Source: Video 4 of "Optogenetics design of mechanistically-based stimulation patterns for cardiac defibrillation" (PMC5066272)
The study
The authors build a wide-field macroscope that maps electrical activity in whole, isolated, perfused mouse hearts and can also stimulate them with patterned blue light through Channelrhodopsin2 (ChR2). They use it to study ventricular arrhythmias and ways of stopping them.

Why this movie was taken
It is one of two recordings that characterise ventricular tachycardia before light is used to intervene. The heart is perfused with glucose-free, non-oxygenated solution to mimic ischaemia, and tachycardia is triggered by a short burst of rapid electrical pacing. Blebbistatin stops contraction. The heart is loaded with the red-shifted voltage-sensitive dye di-4-ANBDQPQ. Colour shows the fractional fluorescence change: red is electrical activation, cyan is baseline; there is no spatial or temporal averaging. Single panel, recorded at 2,000 frames per second; the printed clock runs from 0.0 to 59.5 ms. One pixel is about 0.1 mm (from the paper's region sizes). Whether this heart expresses ChR2 is not stated.

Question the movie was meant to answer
How does electrical activation travel over the heart surface during tachycardia, and is activity the same everywhere?

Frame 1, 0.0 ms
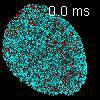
The ventricular surface carries no activation front at this moment: most of the muscle reads near baseline, and the strongly activated points are isolated, as expected from shot noise in unaveraged single pixels. The two halves are not quite equal, however. Averaged over many cells, one lateral half sits at its lowest level while the other reads slightly more depolarised. Because tachycardia has already been induced, this is probably the interval after an activation, with that second half perhaps still finishing repolarisation.

The ventricular wall is a sheet of cardiomyocytes joined by gap junctions. Sodium current depolarises each cell, which passes current to its neighbours, and potassium currents then restore rest. Normally the His-Purkinje network excites the ventricles almost synchronously, and in healthy mouse hearts the surface activates within several milliseconds. The voltage dye in the membranes reports this depolarisation, while blebbistatin blocks myosin, so the electrical wave runs without contraction.

Without oxygen or glucose, ATP falls. In other work, this opens ATP-sensitive potassium channels, lets potassium accumulate outside cells, and weakens sodium current and coupling. Conduction becomes slow and uneven (low-flow ischaemia slows it in mouse ventricle, PMC6798176), so rapid pacing can set off re-entry. The recording asks where the next wave appears, which way it travels, and whether some regions conduct or activate differently. This frame alone cannot show re-entry, a focal source or a blocked region.

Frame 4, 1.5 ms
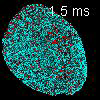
No activation front has crossed the ventricular surface in these 1.5 ms. Most activated points change place from one reading to the next, as noise does. In healthy mouse ventricle, conduction runs at roughly 0.5 mm per ms, so a surface wave would have advanced about 0.7 mm; even a wave slowed severalfold by ischaemia should have left a coherent patch.

The half that read slightly more depolarised at the start still does, and activated points are denser there, set in from its lateral margin, with a few small clusters. Its average level is shifted while its scatter is about the same as in the other half, so weaker dye signal is not a good explanation. These cells are more likely to be repolarising late, although a slow drift in the fractional baseline could look similar. Only growth into a connected, advancing patch would mark a new activation. The next impulse may also still be travelling within the wall or on the far side, hidden from this view.

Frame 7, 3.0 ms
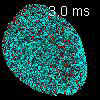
The ventricle has no connected front 3 ms into the recording. The small clusters noted at 1.5 ms broke up within half a millisecond and recruited no neighbours, which argues against early activation there. Single points keep changing place, but the average over that half is still slightly more depolarised than over the other, which remains at its lowest level. That steady offset again fits one half finishing its repolarisation a little later than the other, probably because it was activated later by the previous beat.

This recovery probably matters to the tachycardia. Between beats, sodium channels recover from inactivation, and in other work ischaemia slows that recovery by partly depolarising the resting membrane. How completely each region has recovered helps decide whether the next wave conducts quickly, slowly or not at all, and the earlier-recovered half should be the more excitable one. If re-entry is sustaining the rhythm, its leading edge must now be out of view, within the wall or on the far side; a focal source could simply be between discharges.

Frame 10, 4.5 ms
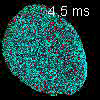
The ventricular surface still carries no connected wave at 4.5 ms. Activated points are loosely scattered, some of them near the middle of the heart, but they are no more numerous than in the preceding milliseconds, they are separated by resting cells, and no region has risen as a whole. The previously higher half keeps a small lead over the other, and its upper part is drifting down, as late repolarisation would do.

A wave rising from within the wall would first appear as a partial, regional rise, because the dye signal at each point sums light from cells at several depths and myocytes firing beneath the surface lift it only partly. That is the sign to look for next: a whole region shifting together. Scattered points alone are noise.

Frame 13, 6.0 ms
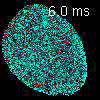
The ventricular surface still has no wave at 6.0 ms, but the balance between its halves has changed. The half that started slightly more depolarised has settled, most clearly in its upper part, and the other half has edged up from its lowest level, so the two now read about alike. Activated points are sprinkled over both and form no front.

The settling supports late repolarisation after a previous beat. The slight rise in the other half could be the foot of a new activation, with depolarising cells deeper in the wall contributing the first light, but it is close to the noise. No leading edge has been visible for 6 ms, so if a re-entrant wave sustains this rhythm, its head has been out of view or in muscle whose signal is too weak to see. The residual signal means this surface was not uniformly at rest, so a circuit that includes it cannot be ruled out. A focal source also remains possible.

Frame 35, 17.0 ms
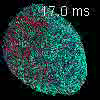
The tachycardia's next wave has now activated the ventricular muscle, but only in one half of the visible heart. Cells at the lower margin began to depolarise at about 8 ms and the lower and middle lateral wall by 9-10 ms; the upper lateral wall followed at about 11-11.5 ms and the band at the top at about 14 ms. The strongest activation has shifted from the lateral wall to that band by 17 ms, while the lateral wall is past its peak but still largely depolarised.

Along the lateral wall this apparent spread, about 4 mm in 2-3 ms, is faster than the roughly 0.5 mm per ms expected of mouse muscle, so part of it is probably a wave arriving from deeper or far-side muscle almost simultaneously along the wall. It then slows to about 0.4 mm per ms near the top, more like conduction along the surface.

The opposite half has stayed at baseline, despite time for a normally conducting wave to enter it. This is the half that repolarised later at the start, so it may still be refractory, or its ischaemic cells may have too little available sodium current; either would block the wave sideways and steer it along one side. The border's straight edges are compression blocks.

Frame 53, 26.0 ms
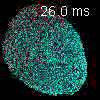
The wave is still travelling: it has turned from the activated half across the top of the ventricle, while the muscle behind it repolarises gradually. The middle of the top reached half activation at about 17-18 ms and the muscle just beyond the midline at about 22-23 ms, roughly 2-3 mm in 8-9 ms. That is about 0.3 mm per ms, slower than the spread up the lateral wall, so conduction is probably failing along this edge. Strong activation persists there at 25 ms and thins at 26 ms.

Repolarisation follows the same order. By 26 ms the lower and middle lateral muscle has recovered about half of its signal, but the upper lateral and top muscle only about a fifth to a quarter, so much of the activated half is still partly depolarised.

The rest of the opposite half stays flat, including at 24.0 ms, where less video compression makes single points stand out without any regional rise. The wave therefore meets block, or very slow conduction, at the upper edge of that half. It may be leaving around this end toward the far side, as re-entry would require, but a focal beat that dies there would look the same.

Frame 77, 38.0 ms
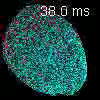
The activated half of the ventricle is still recovering at 38.0 ms, and no second wave has appeared. Its lower and middle lateral muscle has regained roughly three quarters of its signal, but the upper lateral and top muscle, activated last, only about half. The activated points lingering toward the top are therefore slow repolarisation, not just noise. A prolonged low tail is normal for mouse ventricular action potentials, and here it is longest where the wave arrived last and ran most slowly.

At 36.0 ms, another moment with less compression smoothing, single points are denser in the half that fired, as expected if its cells have not finished recovering. The opposite half remains flat, so block at its edge still holds more than 10 ms after the wave reached it.

The lower margin fired at about 8 ms and has not fired again, so the tachycardia's cycle exceeds 30 ms. A re-entrant wave could be travelling through deeper or far-side muscle, or creeping too weakly to see at the edge of the silent half; a focal source awaiting its next discharge would look the same.

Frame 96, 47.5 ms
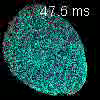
The ventricle still shows no second connected wave at 47.5 ms, and recovery in the half that fired is well advanced but uneven. The lower and middle lateral muscle is more than four fifths recovered, while the upper lateral and top muscle has regained only about 60-70%. The higher density of activated points in that half at 42.0 ms is explained by this unfinished repolarisation, without needing noisier dye signal there.

The first hint of change is in the opposite half: from about 42 ms, muscle at its upper edge, next to where the first wave stopped, reads slightly above its earlier level. The rise is small and compression makes it uncertain, but this is where a delayed wave would emerge. The loose points lower in that half are no stronger than before.

The lower margin has not fired again since about 8 ms, so the cycle exceeds about 39 ms, giving sodium channels a long recovery. At normal speed, a wave leaving the top near 25 ms could have covered roughly 11 mm. Re-entry would therefore need a long hidden path or a very slow passage through ischaemic muscle; a focal source remains possible.

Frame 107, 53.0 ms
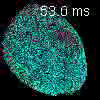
A second region has activated: the upper muscle of the half that stayed silent during the first wave. It rose clearly by 48 ms, including at that instant's less compressed reading, and by 53.0 ms it forms a persistent patch covering about 5 square millimetres, far above anything this muscle did between 15 and 45 ms. Its rise is smaller than the first half's, as expected if fewer sodium channels are available or if part of the wall is not excited.

The patch is spreading. Activation appears at the upper edge by about 48 ms and reaches muscle some 0.7 mm further down the lateral wall at about 51 ms, roughly 0.2-0.3 mm per ms, about half normal mouse speed. These cells are therefore excitable, and the block that stopped the first wave was functional or a long delay, not dead tissue.

The patch lies only 1-2 mm beyond the place where the first wave stopped near 22-25 ms. One wave that crossed this gap with a delay of more than 20 ms, by creeping through depressed muscle or by a longer hidden path, would explain both, and would suit re-entry. A separate focus in this half could look the same.

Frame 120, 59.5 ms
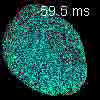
The second activation has become a slow spreading wave in the previously silent half. It travels down that half's lateral wall: its upper muscle peaks at about 52-54 ms and then recovers, while muscle further down rises at about 53-56 ms and is still depolarised at 58-59 ms. In all it covers about 2 mm in 7-8 ms, near 0.3 mm per ms. Single points look separate at 54.0 ms because compression smooths least there, but the regional rise is as strong at that moment. The lowest part of this half has not yet been reached at 59.5 ms.

The half that fired first is back near rest and has not reactivated, so its cycle exceeds about 51 ms. The order over the whole recording is lower margin, first lateral wall, top, and then, after a long delay, the upper and lateral wall of the other half, heading back toward the lower margin. A wave circling the ventricle in one direction, with a slow or hidden stretch between the top and the second half, would produce this order, and the excitable muscle ahead would let it continue. The recording ends before the loop closes, so a focal source with very slow conduction cannot be excluded.

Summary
Gap junctions couple ventricular myocytes, so sodium current in each cell depolarises its neighbours; potassium currents then restore rest. In this heart under simulated ischaemia, no front crossed the surface from 0 to about 7 ms, though one half was still slightly depolarised and settled by about 6-8 ms, probably after a previous beat. The next wave then appeared in the other half: the lower margin at about 8 ms, the lateral wall at 9-11.5 ms, the top at 14-18 ms and muscle just past the midline at 22-23 ms. It slowed as it went, from an apparent speed above normal along the lateral wall, probably a breakthrough from deeper muscle, to about 0.3 mm per ms across the top, where it stopped. Recovery followed in the same order and took until about 50 ms or later at the top. After more than 20 ms, the upper muscle of the second half activated by about 48 ms, and this slow, weaker wave moved down its lateral wall at about 0.3 mm per ms until the recording ended.

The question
The movie answers this largely. Activation was far from the same everywhere: the two halves fired about 40 ms apart, the first strongly (clearest at 12-18 ms) and the second more weakly (clearest at 52-58 ms). The wave's path was lower margin, first lateral wall, top, then the upper and lateral wall of the second half, all in one rotational direction. This fits a wave circling the ventricle with functional block or a very slow stretch between the top and the second half. It was not seen to complete a loop: the first half did not fire again in the 51 ms after its lower margin activated, so the cycle is longer than that. A focal source with very slow conduction, or a separate focus in the second half, cannot be excluded without deep or far-side views. Compression blocks make the exact fronts unreliable, although the less compressed frames show both activations.

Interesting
First, the wave lost more than 20 ms between muscle just past the midline and the second half, only 1-2 mm away. A direct crossing would mean less than 0.1 mm per ms, several times slower than anywhere else on the surface; a longer path through the base, the septum or the far side would do as well. The paper's other tachycardia recording favours a long path: there a wave runs continuously up one side, around the upper end and down the other in about 37 ms. Confidence that the delay is real is high; confidence in its cause is low. Far-side mapping, or light applied to this stretch in a ChR2 heart, would test whether the tachycardia depends on it.

Second, the halves are out of phase at the start as well as at the end. The second half is slightly depolarised and falling at 0-6 ms, much as its upper part is falling again at the end, which would suit a cycle of roughly 60 ms. Confidence is low, because slow baseline drift could contribute. A recording covering several cycles would settle it.

Third, repolarisation varied across the path. The lower and middle lateral muscle lost half its signal about 13-16 ms after activation, whereas the top took about 18-26 ms. Opening of ATP-sensitive potassium channels should shorten action potentials, so either it was uneven or the slow end was held up by neighbouring depolarised cells. Confidence is moderate. Raw traces with and without glibenclamide would help. The several-millisecond local rise is not itself evidence of weak sodium current: comparable rises occur in the paper's other recordings of spreading waves, and in other work local conduction velocity, not single-cell excitability, mainly sets the optical upstroke (PMC6798176).

